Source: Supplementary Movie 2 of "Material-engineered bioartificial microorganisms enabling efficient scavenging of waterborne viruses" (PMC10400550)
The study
The authors feed the single-celled freshwater ciliate Paramecium caudatum ("Para") with magnetic iron oxide (Fe3O4) nanoparticles carrying an antibody against the virus EV71. The particles are meant to be taken into the food vacuoles. The fed cells are called engineered Para, or "E-Para". The aim is to use them against viruses in water.

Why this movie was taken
It is part of the check on how the ingested particles affect the cells' basic biology. It shows live E-Para; the printed label reads "E-para". By the paper's standard protocol, E-Para are made by about 2 h of feeding with 200 µg/mL particles in a phosphate buffer at 25 °C. It is a single-panel transmitted-light view with no fluorescent marker mentioned; the type of microscope is not stated for this movie. Unfed natural Para are in a separate movie (Movie 1), and the magnet test is in another (Movie 3). No clock or scale bar is visible in the first and last frames; frame interval, playback speed and scale are not stated. About half of the 901 frames are duplicates.

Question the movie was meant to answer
How do the particle-fed cells move, in speed and direction?

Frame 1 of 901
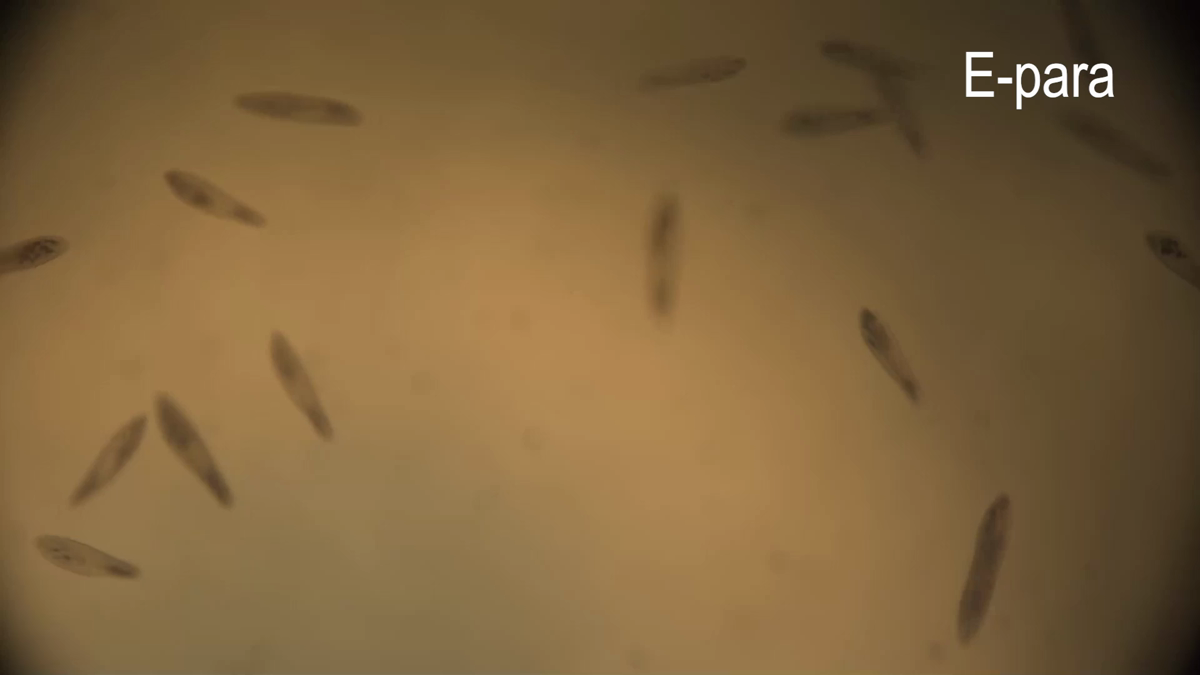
These Paramecium caudatum are single cells that swim and feed with the same coat of cilia. Each cilium is driven by dynein sliding its microtubules; from other work, the coat beats in oblique waves that push the cell forward along a left-handed helix. When the front end hits something, the membrane depolarises, voltage-gated calcium channels in the cilia open, and the beat reverses, so the cell backs up and sets off on a new heading. Oral cilia sweep particles into the gullet, where membrane pinches off as food vacuoles that circulate, acidify, digest and finally empty at the cytoproct. The antibody-bearing iron oxide should have entered by this route, and the movie asks whether cells carrying it still swim and steer normally.

About sixteen cells are spread through the water, slender and intact with no rounding or blistering, so feeding has not grossly damaged them. They point in many directions and lie at different depths, some sharp and some blurred, with no common alignment. Several hold dark patches, often toward the ends, probably particle-filled vacuoles, although ordinary food vacuoles or crystals would also absorb or scatter light. Cilia are not resolved, and one frame cannot reveal speed or heading; displacement in later frames must do that.

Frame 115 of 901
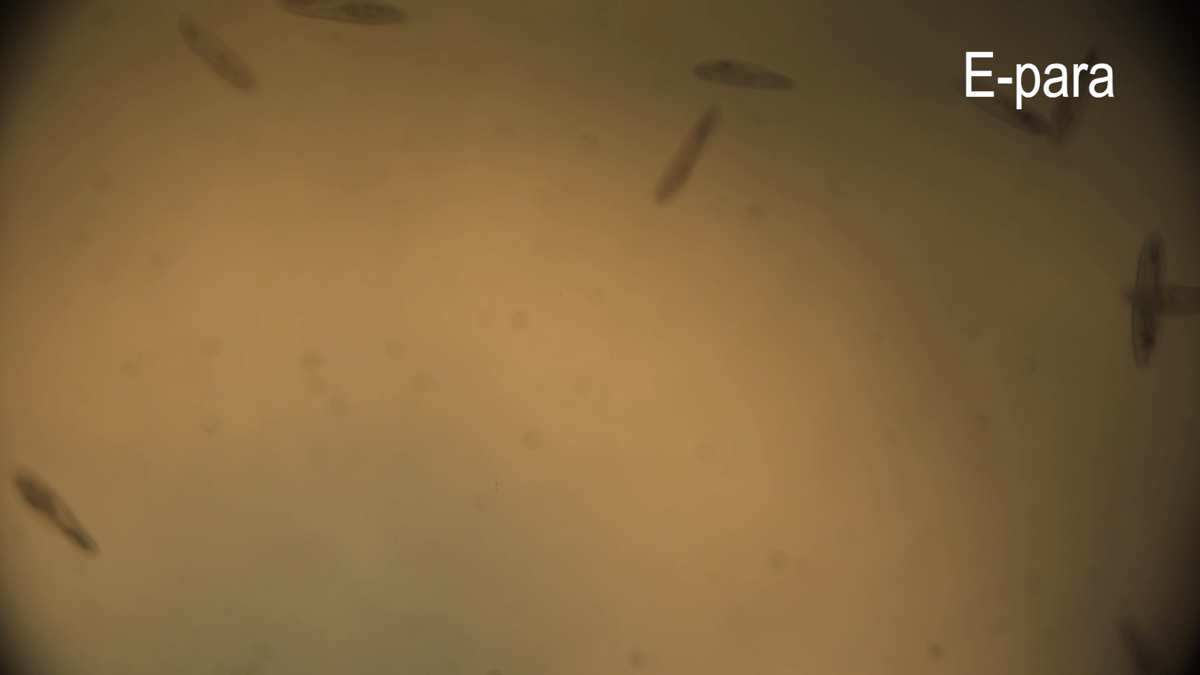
The particle-fed cells are swimming under their own power, so their ciliary dynein still works and is being supplied with ATP. One cell runs from the upper left to the lower right, advancing along its long axis by roughly one and a half body lengths every 19 frames. Another climbs toward the upper right, and a third crosses near the top toward the left. These different headings rule out a common current, and specks in the background stay put, so the stage is not moving.

These runs hold nearly constant pace and bend little, with no clear reversal. Two other cells already interrupt forward swimming to turn. One near the lower-left corner almost stops and shortens by about a third as it tips in depth, then leaves with the same end leading. A climber at the right slows to less than half its pace while its axis swings about 60° counterclockwise and back. Uneven ciliary beating could do this without reversal. Dark inclusions remain inside moving cells, so carrying them does not stall swimming. The centre has emptied because cells swam out; about nine remain, mostly peripheral, possibly by chance.

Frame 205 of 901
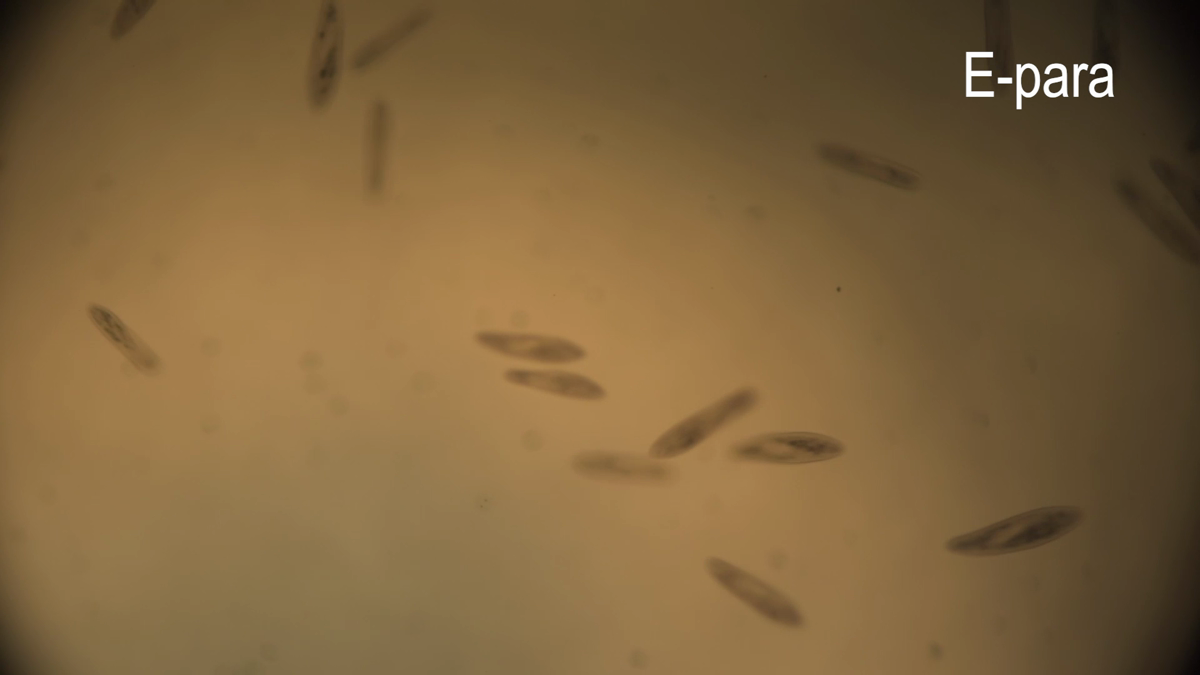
One particle-fed cell now performs a complete avoidance reaction, so the switch from forward to reversed ciliary beating works under the load. It had been climbing toward the upper right, which identifies its front. At about frame 145 it stops and shortens as it tips, and by about frame 177 it has shifted back roughly three-quarters of a body length. The end that had been in front, marked by a dark body, now trails. The front then swings clockwise through about 110°, and the cell runs rightward with that end leading. From other work, calcium entering the cilia reverses their beat, and such reactions can also arise spontaneously (PMC10206458); no obstacle is visible here. A cell near the upper-right corner probably does the same: it turns about 110° and then runs leftward with its other end leading.

Most cells keep cruising at about one body length every 15 frames and refill the centre from several sides, so the earlier clearing was traffic passing through. The central group is a crossing, not a clump: two leftward cells bend until nearly parallel while another passes them, probably at different depths. The varied headings show no shared pull or attractant.

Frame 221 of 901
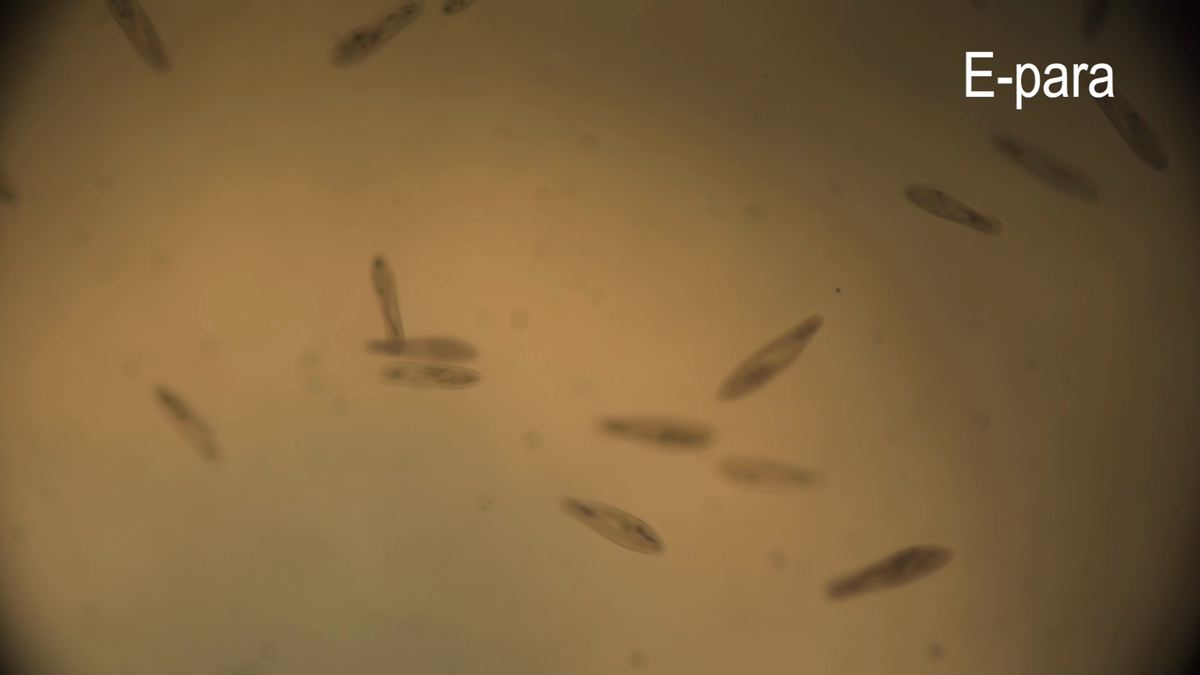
Two particle-fed cells near the upper-left edge now change heading sharply, but without the backing leg of an avoidance reaction. One swings its visible body clockwise through about a right angle at the edge. Its neighbour pivots about 50°, shifting only about half a body length. The neighbour had climbed in with its upper end leading and keeps that end in front as it swings, so this is a forward turn, probably by uneven beating around the body. From other work, the swivel of an avoidance reaction also uses altered beating, but after backing up. The edge cell is partly out of view, so its front is less certain.

Elsewhere, cells keep cruising at about 0.8 to 1.4 body lengths per 16 frames; some of that spread may come from tilt. In the centre, a leftward and a rightward cell pass without deflection, probably at different depths. A descending cell now overlaps the upper member of the parallel pair, but contact is unresolved. A cell climbing leftward comes into focus with dark inclusions toward both ends, possibly particle-filled vacuoles, and keeps pace.

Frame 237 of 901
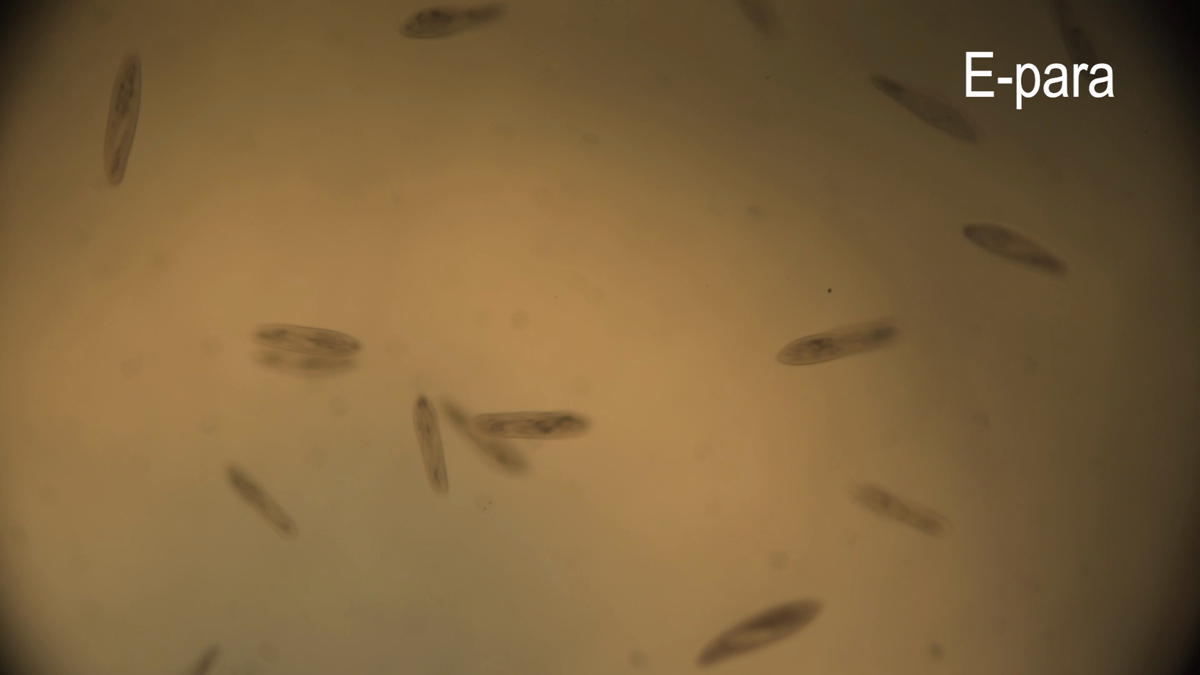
The two particle-fed cells that turned near the upper-left edge now finish reorienting and move off, so steering and propulsion still work together under the load. The edge cell swings roughly another 45° clockwise, fastest at first, while advancing about one body length; its neighbour levels out and runs rightward. Neither backs up, which makes a tight forward turn more likely, although a brief earlier reversal remains possible.

The descending cell crosses both members of the parallel pair without slowing or changing heading, arguing that they lay at different depths and did not collide. The pair travels on leftward, the upper cell sharpening as the lower blurs. Right of centre, one cell advances only about half a length while turning some 20–25° clockwise, and its inclusions shift in appearance, probably because it rolls about its long axis. Most others cover 0.8–1.5 lengths, so cells differ in pace, but without unfed controls this cannot be attributed to particle loading.

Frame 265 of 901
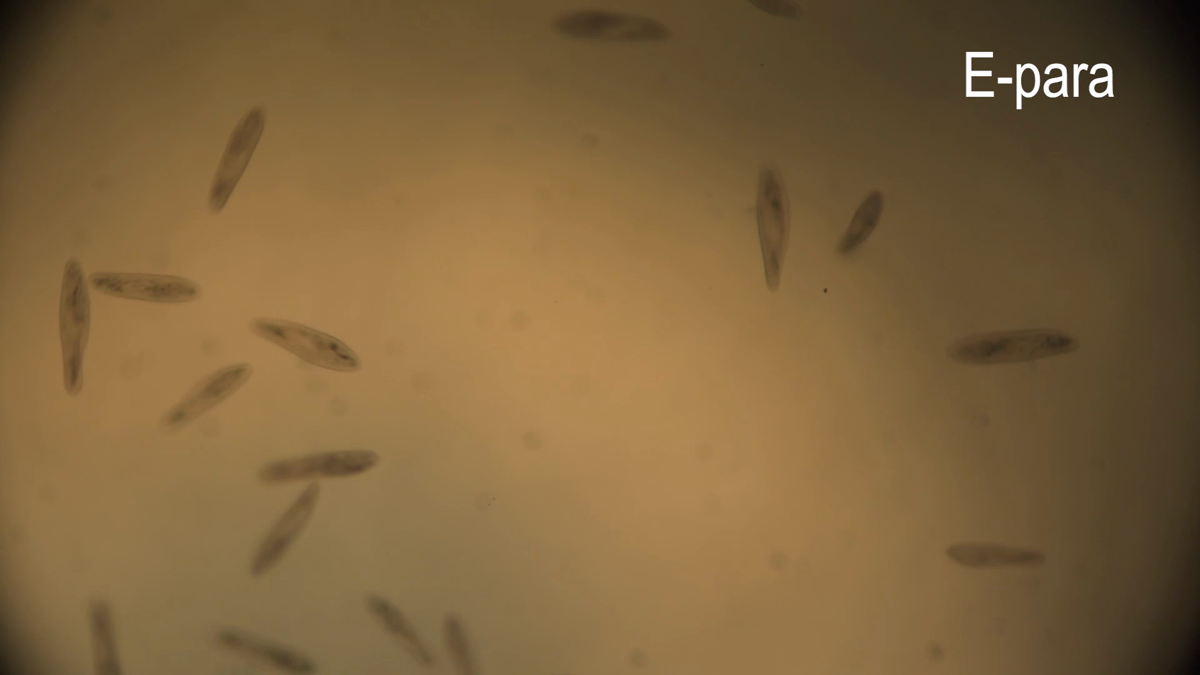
A loaded cell near the right side runs another full avoidance sequence of backing and swinging; it is probably the one that reversed before frame 205. It had been swimming rightward, so its right end is the front. At the start of this interval it stops and moves leftward about 1.1 body lengths without turning round, briefly faster than it had swum forward. That is best explained by reversed ciliary beating, probably after calcium entry. It then shortens to an oval as it tips along the viewing axis, and its visible axis swings clockwise by roughly 120° almost in place, while a cell beside it descends more than a full length. No obstacle is visible.

The lower member of the former parallel pair pivots about 35° counterclockwise, then nearly halts. Its rear edges back slightly, too little to establish ciliary reversal. The upper member slows as it nears the descending edge cell, but contact is unresolved. Crossing cells in the centre separate without deflecting, again implying different depths. As one of them slows and comes into focus, discrete dark bodies appear clustered in its trailing half, probably particle-filled vacuoles. Most others cruise on, with varied headings.

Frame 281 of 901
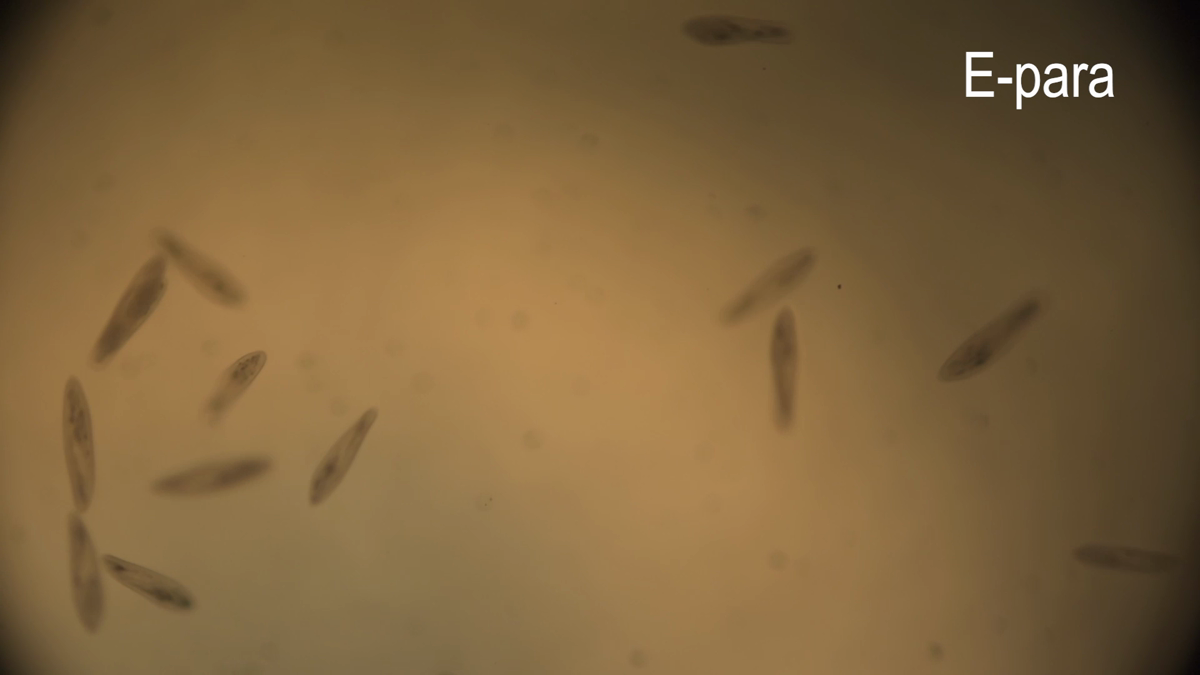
At least three particle-fed cells now reorient nearly in place, and the rightmost clearly swims backward. It had crossed the area toward the upper right and then rightward with its right end leading, so that end is the front. Now it slows, edges rightward, and from about frame 271 shifts toward the lower left along its own axis without turning around, while the axis pivots about 30° counterclockwise. That fits cilia reversing their beat direction, probably through calcium entry as in an avoidance reaction.

The upper member of the former pair pivots about 60° counterclockwise beside the descending edge cell, a possible contact response, though the edge cell continues undeflected. A descending cell then overlaps the pivoting one, so their darker shared outline is not extra cargo. The lower member shortens by tipping and drifts slightly rearward, bringing a cluster of small inclusions into focus.

The right-side cell that had backed up and tipped now lengthens and leaves toward the lower left at about one body length per 16 frames. Its swing of about 120° would have brought its front round to that side, so this is probably renewed forward swimming, completing its avoidance reaction.

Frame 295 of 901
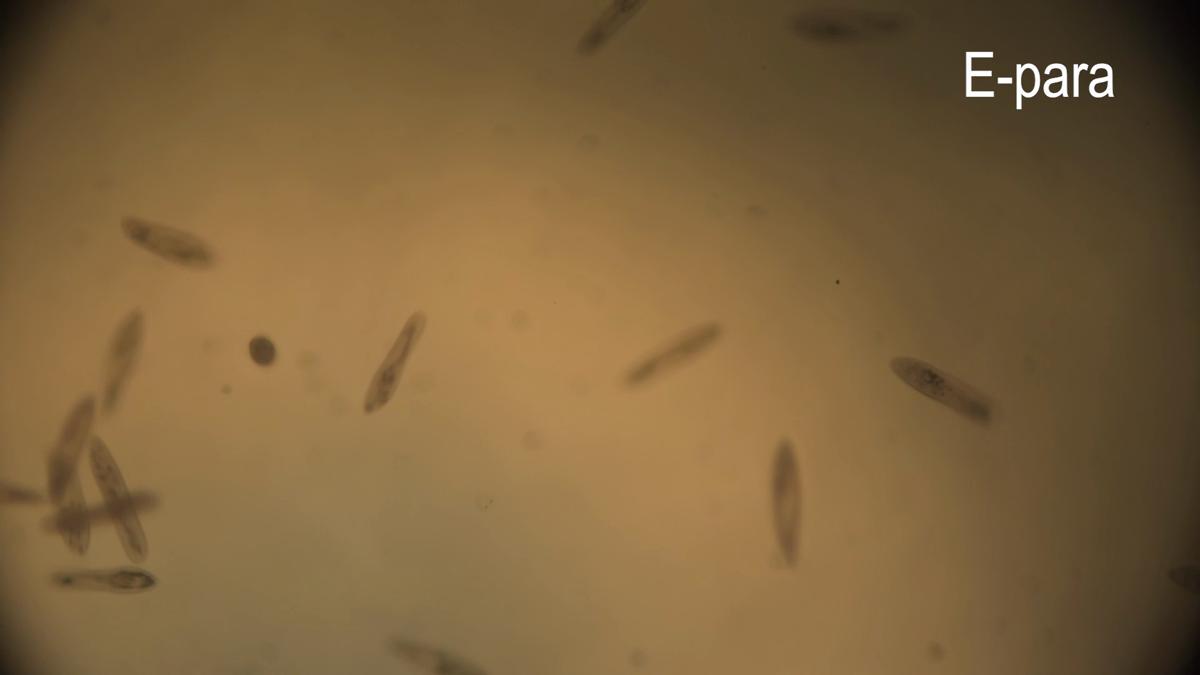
The right-side cell that had reversed now reaches the swivel stage of its avoidance reaction, supporting calcium-driven steering under the load. It drifts a little farther toward the lower left, bringing the backing leg to about two-thirds of a body length, then its right end swings clockwise by about 65° while the left end shifts little. From other work, a Paramecium backs up and then swings its front while its rear stays nearly still (PMC8208649). That matches the right end being its front, as its earlier run showed.

The lower member of the former pair tips until it is seen nearly end-on. It darkens because light crosses more of its length; this is not cargo gain or cell rounding. As it tips, a small speck separates from the tip that had led its run and stays behind where nothing lay before the cell arrived. The cell may have carried or shed it; because it left the front tip rather than the rear, where waste is normally expelled, egestion is less likely but cannot be excluded.

Near the left edge, the overlapping pair separates, confirming two cells. A leftward cell crosses others undeflected, implying separate depths. Cruising cells still cover about one body length per 14 frames, while this crowded group moves and pivots unevenly.

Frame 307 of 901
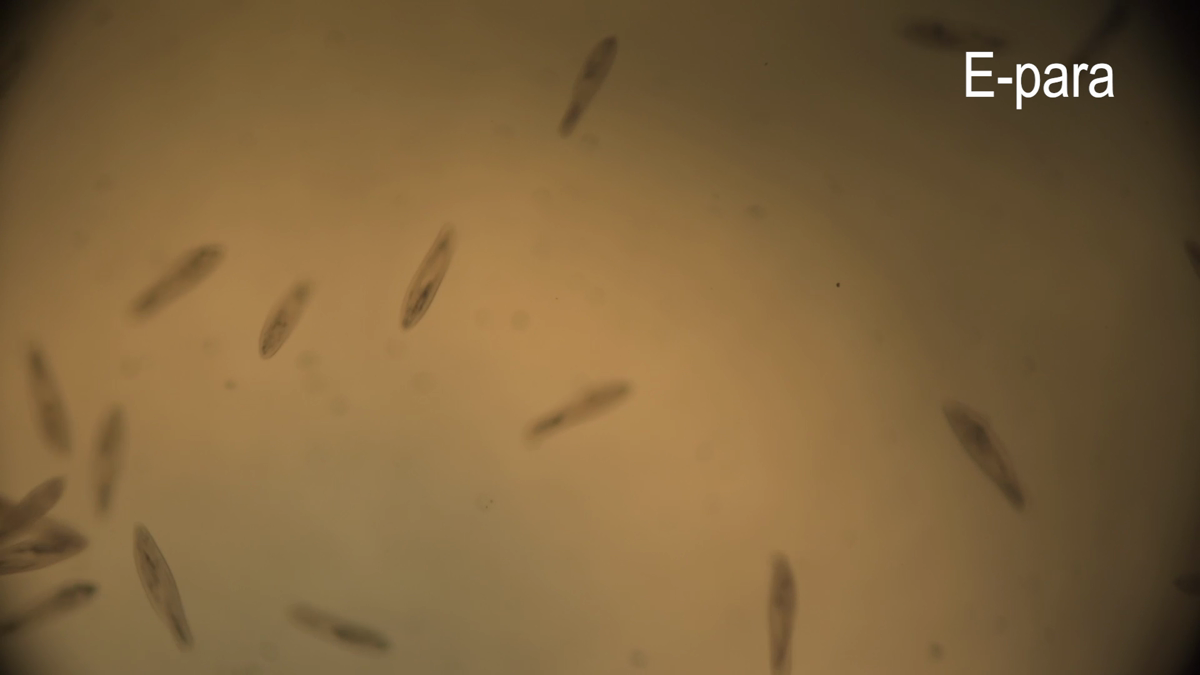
The right-side cell completes its avoidance reaction and resumes swimming, so calcium-driven reversal remains reversible in a particle-fed cell. It first pivots with little travel, then runs toward the lower right with its right end leading, covering about two-thirds of a body length while turning another 25–30° clockwise. This strengthens the view that the right end is its front and the leftward leg was backing. From other work, forward beating returns as calcium is removed from the cilia.

The end-on cell tips back toward the focal plane, lengthening and losing its darkness as small inclusions become distinct. This confirms that it had not rounded up. Above it, a cell pivots roughly 55–60° counterclockwise, shifting only about a third of its length; no obstacle is visible.

Near the left edge, one cell climbs out from beneath its neighbours while others descend or leave leftward, so the crowd is dispersing rather than clumping. Elsewhere, cells cruise at close to one length per 12 frames.

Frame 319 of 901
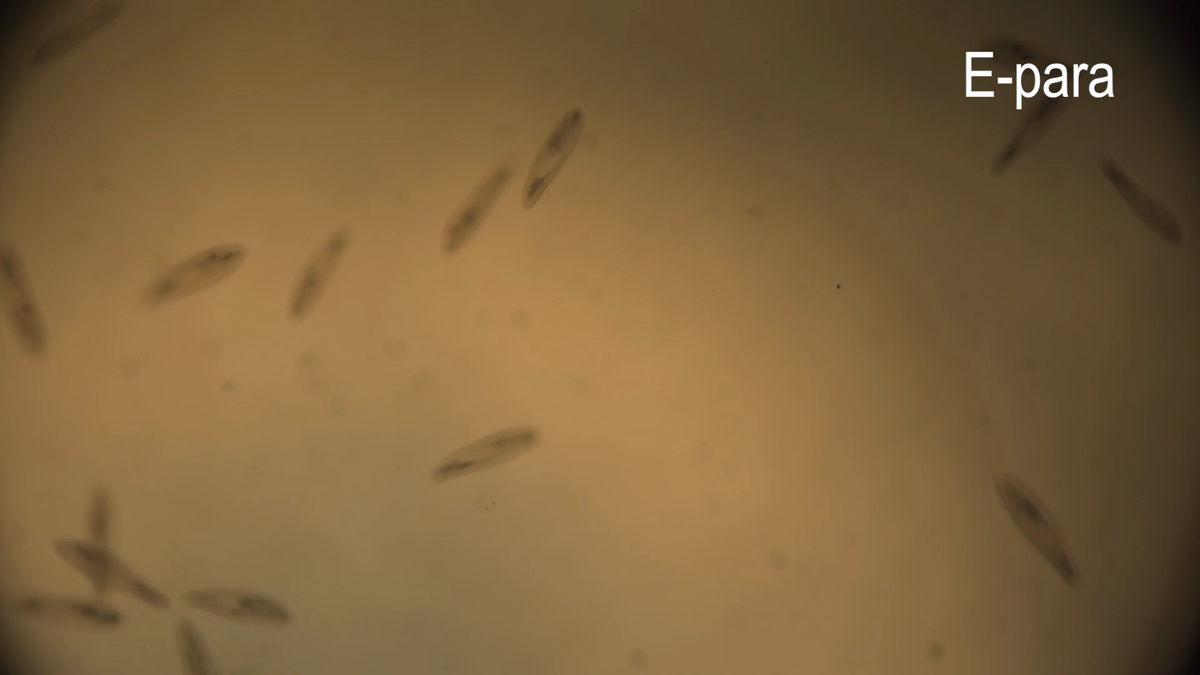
Normal cruising is re-established after the avoidance reaction: the right-side loaded cell now swims straight toward the lower right, covering about three-quarters of a body length with almost no further turning. Its forward ciliary beat is therefore sustained, consistent with calcium having been cleared from the cilia.

The left-edge crowd keeps dispersing. A cell emerges from beneath its neighbours and runs toward the lower right, crossing a blurrier descending cell. Neither deflects visibly, so they probably lie at different depths; the descending cell's apparent slowing could be tilt or a weaker beat. Below them, another cell turns about 30° clockwise while advancing only slightly, a gentle turn without backing. A cell farther up barely travels, rotates some 10° clockwise and comes into focus, suggesting that swimming slows during reorientation.

Elsewhere, two cells approach on nearly opposite courses without avoidance. Most others cover 0.7–1 length per 12 frames, and dark inclusions near both ends of one swimmer do not stop it.

